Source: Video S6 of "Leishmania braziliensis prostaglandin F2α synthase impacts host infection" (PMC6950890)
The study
The authors examine prostaglandin F2α synthase (PGF2S), an enzyme of the parasite Leishmania braziliensis, asking when it is expressed, where it is located, and whether it matters in infection of mouse bone marrow-derived macrophages.

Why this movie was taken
It follows living macrophages carrying a high number of parasites that express PGF2S fused to mCherry, integrated at the parasite ribosomal locus. Macrophages were exposed to late-stationary-phase promastigotes for 2 h, washed, and kept at 33 °C and 5% CO2 in an imaging incubator for up to 48 h. Single panel: bright field (grey) merged with mCherry fluorescence, which reports the tagged enzyme; it appears cyan, the pseudocolour used in the paper's figures. Parasites expressing mCherry alone are the control, in other movies. No clock is printed, and the frame interval and exact period covered are not clearly stated. A black scale bar is visible at first, with no printed length (the related figure panel uses 10 µm).

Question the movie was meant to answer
Where is the tagged enzyme's fluorescence in heavily infected macrophages, and does its distribution change over time?

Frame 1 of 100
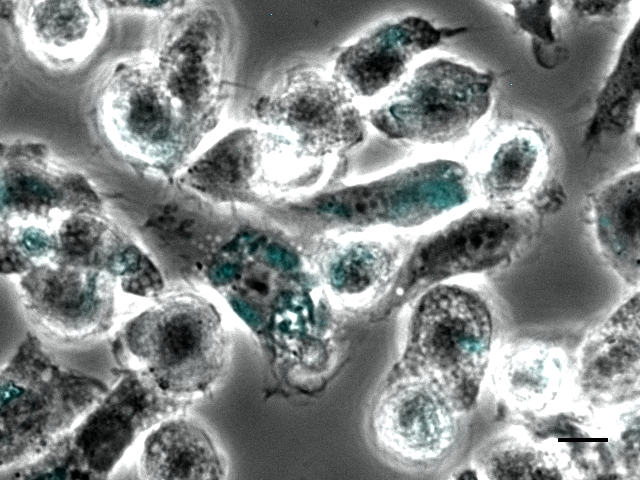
These are mouse bone marrow-derived macrophages, phagocytes that have taken up Leishmania braziliensis promastigotes. In Leishmania infections generally, the engulfed promastigote ends up in a phagosome that fuses with lysosomes, and there it becomes a small, round amastigote with a very short flagellum. These parasites make PGF2S, a reductase that produces prostaglandin F2α, fused to mCherry. Because the gene sits in the ribosomal locus, expression is probably strong and constant, so changes in signal would say more about where the protein is, or about parasite number, than about normal regulation. The experiment asks whether the enzyme stays within parasites or reaches the host cell.

Infection is already established but uneven, and the parasites are still promastigote-like. One spread macrophage holds roughly ten compact PGF2S-mCherry bodies around a darker central region, and thin labelled threads, their flagella, curve out of the densest cluster. The tagged enzyme therefore fills the parasite body and reaches into the flagellum. An elongated neighbour has a broad, hazy signal filling its blunt end, with smaller patches toward its tapered end. That haze could be out-of-focus parasites or enzyme outside them; one frame cannot decide. Other macrophages show little signal. The hosts range from flattened and elongated to rounded and phase-bright, the latter loosely attached or possibly stressed.

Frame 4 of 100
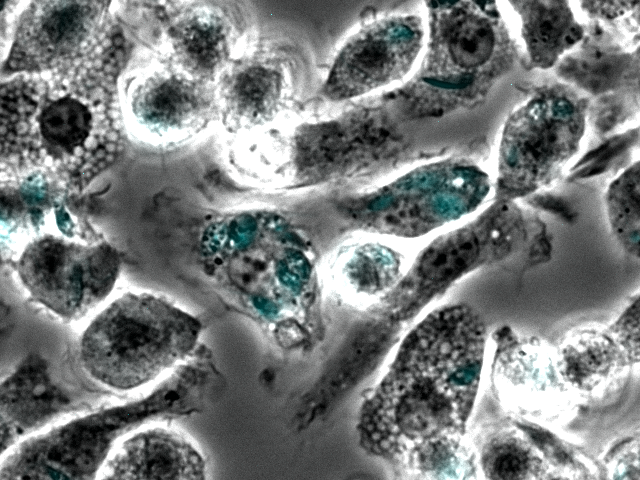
The macrophages are crawling and changing shape while the parasites stay inside them, and PGF2S-mCherry remains in compact compartments with thin flagella attached. The elongated host shortens and broadens, and its hazy signal resolves into several separate bodies. That favours out-of-focus parasites over enzyme spread through the cytoplasm, although fainter signal between the bodies leaves some release possible. A rounded neighbour flattens and likewise reveals distinct bodies.

In the heavily infected macrophage, the central region is now clearly the nucleus, with dark nucleoli. The labelled bodies shift around it, probably carried by the host's cytoskeleton as the cell reshapes, and their long flagella loop along the host's margin. Their changing outlines do not show parasite division.

Another spread host contains a slender, curved body, a parasite that still looks promastigote-shaped. Two foamy macrophages are packed with phase-bright vesicles, perhaps lipid droplets or vacuoles. The upper one carries almost no signal in its cytoplasm, though a tangle of flagellated parasites lies in cells at its lower margin; the lower one holds a single oval parasite. Vesicle-filled cytoplasm alone therefore does not mark heavy infection.

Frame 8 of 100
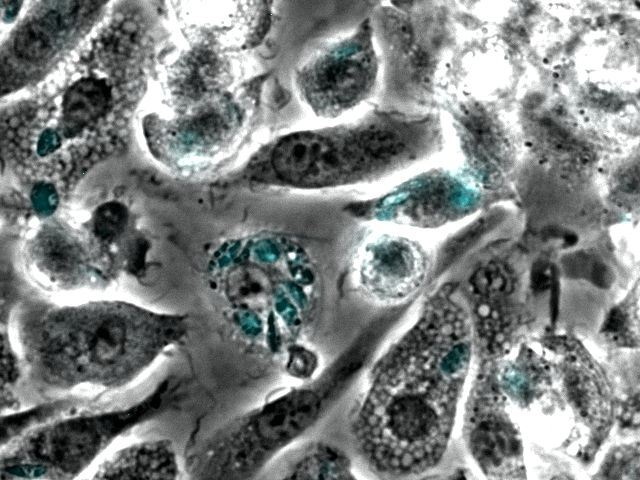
The parasites in the most heavily infected macrophage now stand apart as many oval or tapered bodies packed around the nucleus. PGF2S-mCherry fills these bodies, while the host nucleus stays dark and the cytoplasm between them is only weakly lit, which strengthens the case that the enzyme is mostly retained in the parasites. What looked like a few larger patches were clusters, now better spread or focused; I cannot claim division. Faint labelled flagella loop around the host's rim, so these parasites have not yet completed the change to amastigotes.

The elongated host's signal blurs again as the cell contracts, and its neighbour's bodies became hazy as that cell rounded. Such haze probably reflects thickness and defocus more than release.

The upper foamy macrophage now holds a compact parasite near its nucleus, trailing a long flagellum, with a second flagellated one at its margin. Both probably came from the group of parasites that lay in cells at its lower edge, which broke up over the preceding frames. On the other side, rounded cells and debris crowd in, suggesting detachment or death, but uninfected-looking cells are involved too.

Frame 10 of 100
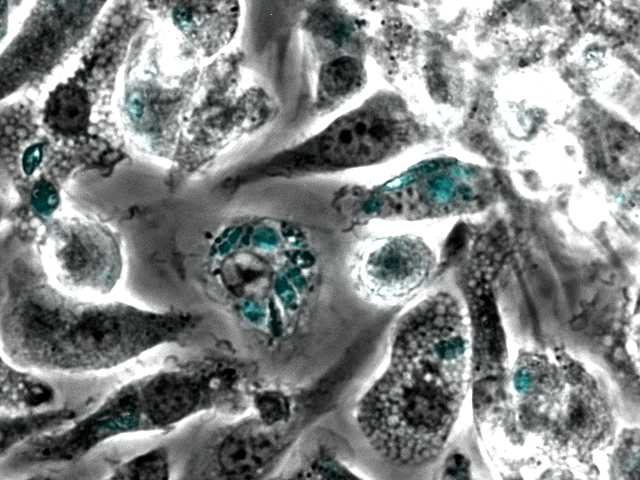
The parasites travel with their hosts: as a macrophage near the lower edge crawls inward, its labelled body follows just behind the nucleus, so the vacuole is probably carried along as the cell moves. The most heavily infected macrophage, by contrast, stays put, and its PGF2S-mCherry bodies keep nearly the same arrangement while the nucleus beside them changes appearance. Their stable positions suggest tightly packed vacuoles, with no clear gain in parasite number.

The elongated host spreads again and resolves into a round body, smaller ones and slender profiles along one margin, with unlabelled vesicles between them. This again favours enzyme held in parasites, with haze coming from cell thickness. In the foamy macrophage, the oval body turns and looks lobed, perhaps adjacent parasites reorienting; division is possible but unproven.

Rounding is not always a step toward death: the rounded pair near the upper foamy cell flattens again, exposing a compact labelled body.

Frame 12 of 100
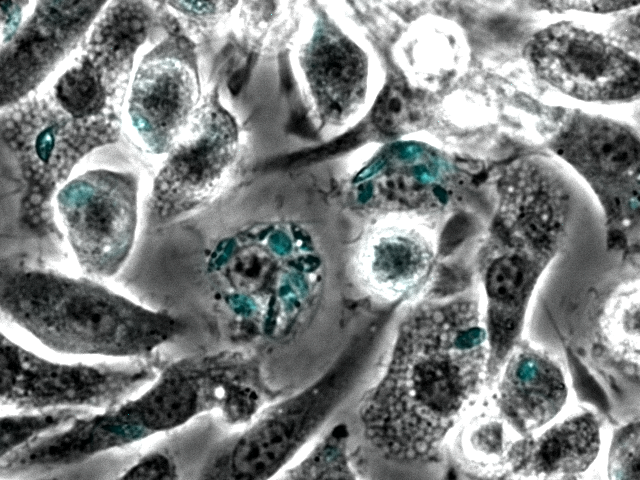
A labelled parasite changes hosts. A rounded macrophage beside the upper foamy cell first flattens until its edge touches the oval, flagellated PGF2S-mCherry body at the foamy cell's margin. One frame later that body has gone from its old place, and a body of similar size lies inside the macrophage's near end with its flagellum running into the cell. The macrophage has probably engulfed a free or shed parasite, or taken it from its foamy neighbour; whether the parasite was inside the foamy cell beforehand cannot be told. The recipient was not label-free: a thin labelled strip already lay along its far side, probably an earlier parasite or its remains. The other parasite stays with the foamy cell, its flagellum still extended.

In the most heavily infected macrophage, the parasites keep their places around a nucleus whose nucleoli are visible again, so this host shows no sign of collapse and no clear parasite increase. The elongated host arches up, and compact bodies stand out along its lower margin, again pointing to retained enzyme. On the far side, a vesicle-packed macrophage spreads without evident label, so the crowded area still holds live, motile cells.

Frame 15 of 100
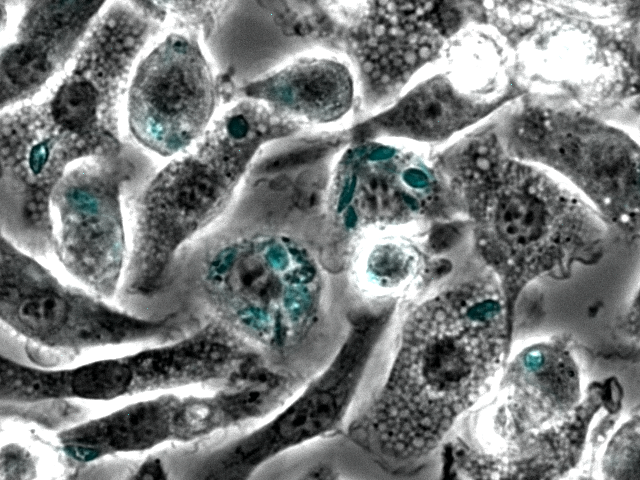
The parasites sit in their own compartments even where the signal had looked diffuse. As the elongated host flattens, its haze gives way to sharply bounded oval and spindle-shaped bodies, and one now lies inside a clear halo, probably a parasite in a vacuole, though phase optics can exaggerate such a rim. About two thirds of this host's PGF2S-mCherry signal lies in compact bodies, so the enzyme still looks mainly parasite-associated; weak haze between them leaves minor release open.

Between this host and the upper foamy cell, a small macrophage rounds up, then stretches out with a compact round parasite near its leading tip, trailing a flagellum. A blurred body with a flagellum was already visible while the cell was round, so the parasite was probably hidden by the cell's thickness rather than newly acquired.

Next to the elongated host, an unlabelled vesicle-rich macrophage moves its nucleus forward and spreads a ruffled edge, probably by actin-driven protrusion. Close contact has not visibly passed label to it. The most heavily infected macrophage keeps its parasites in place, again without clear multiplication.

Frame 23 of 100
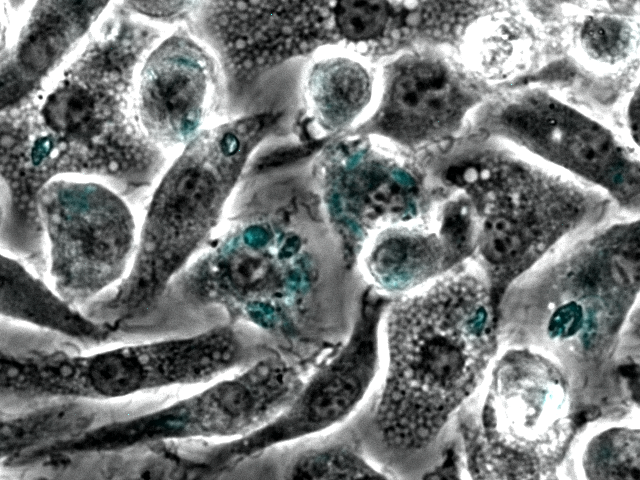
PGF2S-mCherry is starting to leave its compact bodies in some hosts. In the elongated host, fewer and smaller bodies line the periphery, while a granular signal appears in the cytoplasm between them; the compact share falls from about two thirds to under half with little change in the cell's total. Its nucleoli are in focus and the nucleus stays dark, so defocus explains this poorly. In the macrophage that took up a parasite beside the foamy cell, the single body becomes a smaller body with tiny satellites, probably fragments.

A second clearly infected macrophage crawls in from beyond the right margin, so the extra signal there comes from host migration, not parasite multiplication. It carries one large oval parasite with dark gaps inside and an elongated one beside it with a flagellum.

The original heavily infected macrophage spreads wider and keeps its parasites around the nucleus. At the lower left, a crawling macrophage carries its parasite inward. An infected host at the lower right rounds up abruptly and becomes phase-bright, from stress, detachment or preparation to divide. The vesicle-rich neighbour, still without clear label, shifts its ruffling to the opposite side, where bright vacuoles appear behind the edge, probably macropinosomes taking in fluid.

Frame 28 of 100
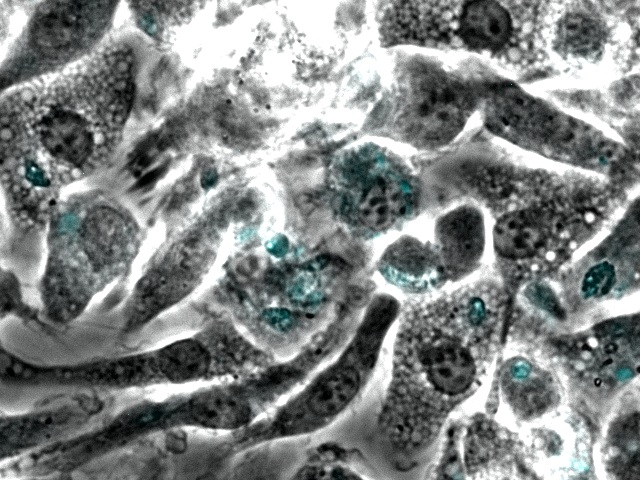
The heavily infected macrophage is losing its steady, spread state. It holds its parasites around the nucleus until just before this frame; then its outline tightens, the nucleus blurs, and the round PGF2S-mCherry body beside it ends up near the margin as a neighbour presses in. This is probably crowding or retraction, and no lysis is evident.

The disturbance comes from above, where the hazy-labelled macrophage beside the upper foamy cell rounds up and moves over the small infected neighbour. A phase-bright mass then spreads across both, perhaps overlapping or dying cells. The small host's parasite, with its flagellum, stays visible through every frame of this overlap, so it is the same parasite rather than a new one.

The elongated host is now compact, and its enzyme is dispersing: only a few small bodies remain at the edge of its nucleus, holding about a quarter of the signal, while a granular signal fills the cytoplasm and leaves the nucleus dark. The total has hardly fallen, so label has moved out of the compact bodies rather than faded.

At the lower right, the rounded infected host probably flattens again and reveals a compact body, which argues against terminal detachment. Additional labelled cells enter from the right, so more signal does not mean multiplication.

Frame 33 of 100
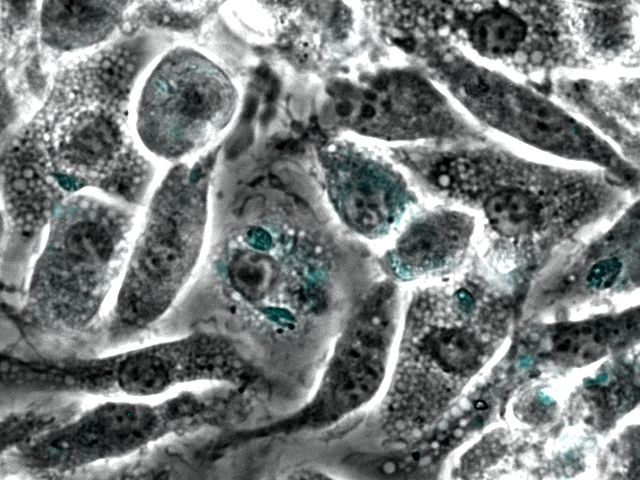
The heavily infected macrophage recovers, so its earlier retraction was temporary and did not begin lysis. It spreads a broad, thin lamella with dark, curved ruffles toward the space opened as the phase-bright mass above withdraws, probably by actin-driven protrusion and new adhesion. Its nucleus comes back into view with a prominent nucleolus, flanked by two sharp oval PGF2S-mCherry bodies and a fainter group on its far side. The round body that seemed pushed to the margin is again beside the nucleus. The lamella stays essentially dark, but it is too thin to test for dispersed enzyme; weak granular signal does surround the nucleus.

The small spindle-shaped host keeps its labelled parasite at the tip. A phase-bright rounded cell, probably one small cell that moved over this tip, flattens beyond it and shows slender and compact labelled bodies, so it is infected too. The formerly elongated host becomes teardrop-shaped. Its cytoplasmic signal has about doubled since the previous note and clearly exceeds that over its nucleus, with only a few compact bodies left on one side. In the macrophage that took up a parasite, two small round bodies and fainter specks now replace the single larger one.

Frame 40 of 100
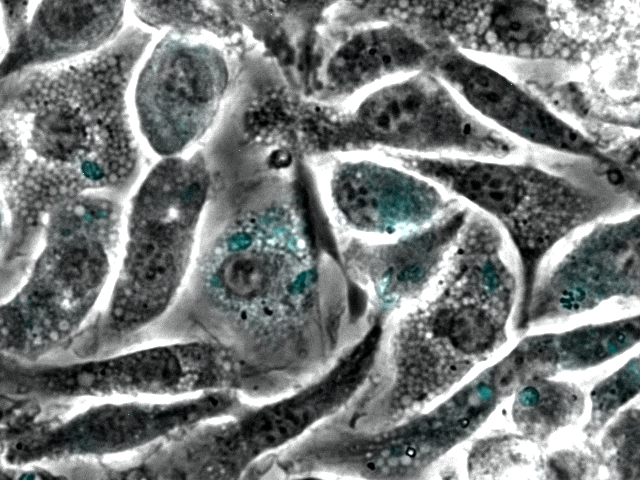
PGF2S-mCherry has now largely left compact bodies in the formerly elongated host. As its nucleus moves to the opposite end, granular signal fills the remaining cytoplasm around an unlabelled nucleus, and compact bodies hold only about a tenth of a total almost as large as when parasites were distinct. Its nucleoli are sharp, and uninfected-looking neighbours show no comparable signal, so neither defocus nor ordinary autofluorescence explains this well. Parasite lysis and release, or export from living parasites, could both do it.

The heavily infected macrophage rearranges its parasites: the oval body that lay below the nucleus moves around to its side, while the upper one stays put, probably because the vacuole is carried along the cytoskeleton. Fine granular signal now surrounds the nucleus as well. Meanwhile a neighbour pushes in from above, then withdraws, and the host's lamella narrows where a thin, dark process remains. The small neighbour flattens and reveals compact labelled bodies.

In the macrophage at the right, the large oval breaks into a cluster of phase-dark dots, its signal dims and the surrounding cytoplasm lights up evenly. This is probably a parasite breaking down, not dividing.

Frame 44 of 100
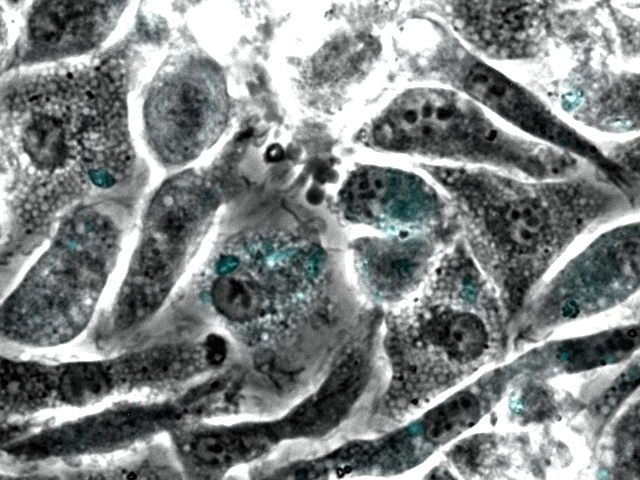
The heavily infected macrophage stays vigorous, ruffling while it gathers its parasites on one side of the nucleus. As the thin neighbouring process withdraws, its lamella broadens, and curved, partly circular folds rise on the upper side, then fade as others appear below. These are probably actin-driven ruffles, which can drive macropinocytosis, though no uptake is resolved. Its nucleus shifts away from the parasites, and the oval PGF2S-mCherry body beside it ends up above, near the others. Brighter slender profiles emerge between them, perhaps parasites coming into focus, so not evidence of division. The lamella remains dark, but weak granular signal fills the cytoplasm around the nucleus.

Above it, the vesicle-packed neighbour's extension thins and pulls back as a phase-bright mass moves in, leaving dark, rounded beads, perhaps retraction remnants or blebs. The small infected host below the hazy-labelled cell rounds up; its bodies thin out as haze grows between them.

In the macrophage at the right, the cluster of dots shrinks into one small, dim body with dark inclusions, while the cytoplasm around it stays evenly lit and its nucleus dark. The continuing loss of label favours parasite breakdown over a mere change of focus.

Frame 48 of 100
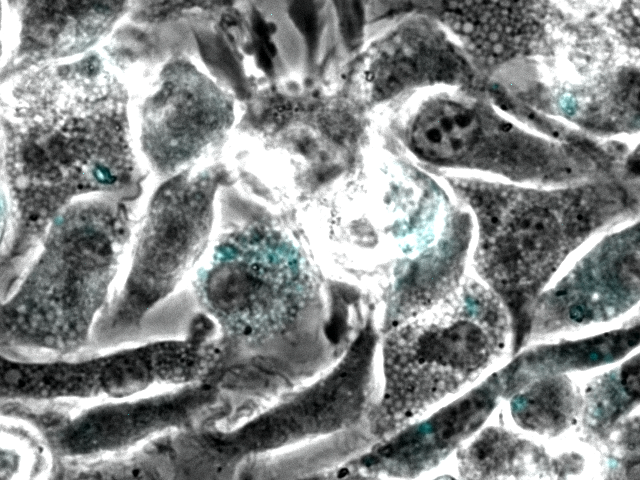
A crowding macrophage, or group of them, pushes into the infected area. The phase-bright mass from above sends a process with dark, rounded tips between the heavily infected macrophage and the compact, hazy-labelled host, probably by actin-driven protrusion. Since the dark beads lead this advance, my reading of them as retraction remnants now looks wrong.

The hazy-labelled host is overridden and squeezed aside, first gradually, then abruptly: by this frame its place is phase-bright, and PGF2S-mCherry shows along the far side. The label still outlines a narrowed cell with a dark, nucleus-shaped gap, so this host has probably been pushed and covered rather than lysed. Below it, the small infected host keeps only haze and a short streak where compact bodies had been.

The heavily infected macrophage pulls back its lamella where the intruder presses, yet keeps ruffling below. Its parasites bunch above the nucleus among fine granular signal that leaves the nucleus dark. No multiplication is evident.

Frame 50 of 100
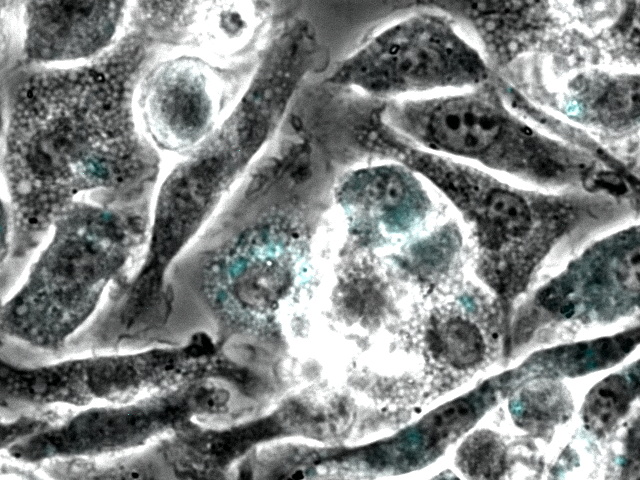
The intruding macrophage slides off the hazy-labelled host and settles beside the heavily infected one, and both hosts survive the encounter. The hazy-labelled host comes back first as a thin cap, then as a compact cell with sharp, unlabelled nucleoli and PGF2S-mCherry across its cytoplasm. Even haze beside a focused nucleus, with almost no compact body left, again points to label outside intact parasites. The small host below it now looks the same: its compact bodies are gone and haze remains, though its rounding could hide some.

Pressed on one side, the heavily infected macrophage extends a ruffled, largely dark lamella into the space vacated above. Its parasites spread from a bunch above the nucleus into an arc around it, probably carried as the host repolarises; the oval body stays beside the nucleus, with no clear multiplication. Weak granular signal fills the cytoplasm on the nucleus's other side.

The unlabelled-looking spindle cell next to it also stretches into the gap. Beside the upper foamy cell, the faintly labelled macrophage rounds up quickly, perhaps loosening its adhesion or preparing to divide; no chromosomes are resolved.

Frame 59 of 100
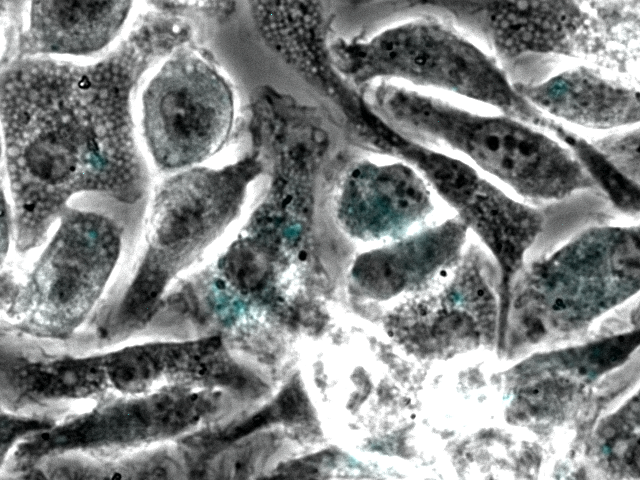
The heavily infected macrophage repolarises and sorts its parasites around its nucleus. It extends steadily into the space left as the unlabelled spindle cell beside it shortens, led by a dark ruffled front, probably actin-driven. The arc of PGF2S-mCherry bodies divides into a compact body ahead of the nucleus and a cluster behind it, probably vacuoles carried along with the cytoskeleton. The bodies that stand out are fewer and rounder, and together cover clearly less area than in the early frames, while granular signal persists in the cytoplasm around the dark nucleus. Overlap may hide some, but parasite rounding or loss is becoming the better reading. The front stays dark.

The intruder backs away, rounds into an intensely phase-bright ball, then gives way to two patchy bright masses. Respreading, division or a second overlapping cell are all possible. As the pressure lifts, the small infected host abruptly stretches, exposing an unlabelled nucleus ringed by haze.

The rounded macrophage beside the upper foamy cell partly flattens and shows one nucleus, so my suggestion that it was preparing to divide looks less likely.

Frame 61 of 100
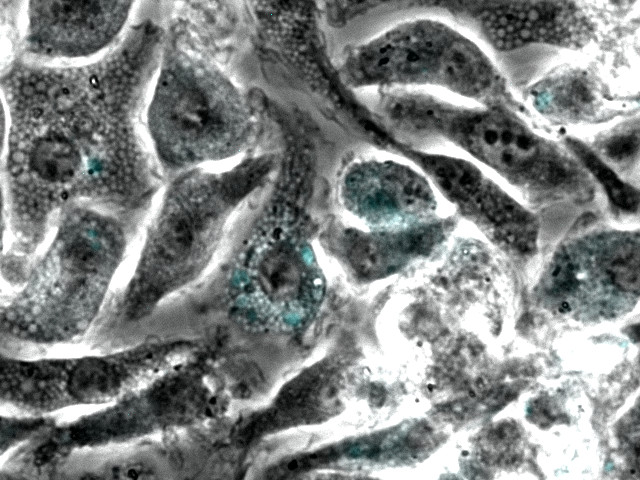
The heavily infected macrophage reverses its advance: its broad front thins, then narrows into a stalk while the cell body draws in around the nucleus, probably as protrusion stops and actomyosin contracts the cell. The rear cluster opens into separate PGF2S-mCherry bodies, now ringing a sharp, unlabelled nucleus among bright vesicles. Overlap had therefore hidden some of them, but their summed area is still less than half of that in the early frames. It does not show division, and only weak signal reaches the stalk.

The phase-bright masses break up into a patchy, swirled sheet that covers the vesicle-rich infected cell below the small host. That cell's compact label blurs to a faint spot, probably because it is being overridden or is rounding; parasite loss cannot be judged. Two daughter cells are not resolved, so division of the intruder remains unsupported.

In the upper foamy cell the parasite's flagellum has almost vanished, leaving a short, compact body: this one seems to be completing its change toward an amastigote. The rounded macrophage beside it flattens fully around one nucleus, so its rounding was temporary. The nearby spindle cell withdraws its long tail.

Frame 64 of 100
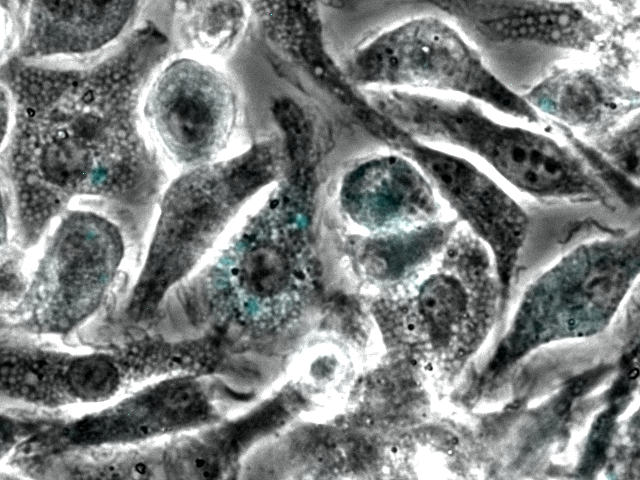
The phase-bright sheet slides away and uncovers the vesicle-packed macrophage, alive, with one sharp nucleus, so brightness alone again did not mean death. Its PGF2S-mCherry persists as a blurred spot where it meets the small infected host, probably the same parasite lying out of focus. A small, dark, faintly labelled round body shifts past its lower side and a phase-bright ball then sits nearby, probably the same loosely attached cell or fragment.

The infected macrophage at the right flattens and extends a tail. Its nucleus is in focus and dark, and weak, even signal fills its cytoplasm without obvious parasite bodies. Since its large parasite broke up earlier and unlabelled neighbours, some just as flat, show no such signal, label released from that parasite is a better explanation than defocus or autofluorescence. The heavily infected macrophage spreads a thin, ruffled, mostly dark skirt below, while small rounded bodies stay around its nucleus amid granular haze.

The macrophage beside the upper foamy cell rounds again quickly and stays round, with a dark centre. This reopens mitosis, though detachment or stress fits equally well.

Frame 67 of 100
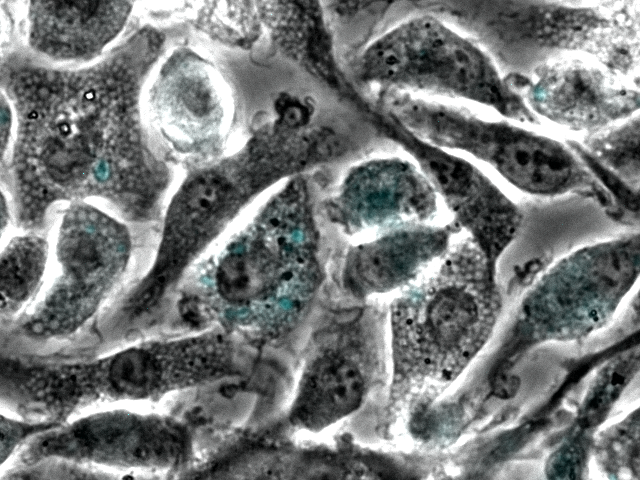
The heavily infected macrophage completes its retreat: its upper stalk thins and disappears and its lower skirt draws in, leaving a compact triangular body, probably through actomyosin contraction and released adhesions. Its nucleus shifts to one side while small, rounded PGF2S-mCherry bodies remain spread around it among vesicles and dark granules. Granular signal also fills the cytoplasm between them and spares the nucleus, so contraction repositions the bodies without clear multiplication but does not argue against release. The spindle neighbour quickly pushes a strongly ruffled front into the vacated space, carrying no evident label.

The macrophage beside the upper foamy cell briefly flattens around a single nucleus, then rounds again, so repeated loss and regain of spreading fits better than mitosis. In the foamy cell, the labelled body becomes a short oval with a pale rim and no visible flagellum, consistent with an amastigote-like parasite in a vacuole.

Below, an unlabelled macrophage with several nucleoli spreads near the earlier phase-bright ball. A faintly labelled ball persists separately, then a similar one lies beside the vesicle-packed cell, perhaps having drifted there. The right-hand host keeps its even haze beside a visible, dark nucleus.

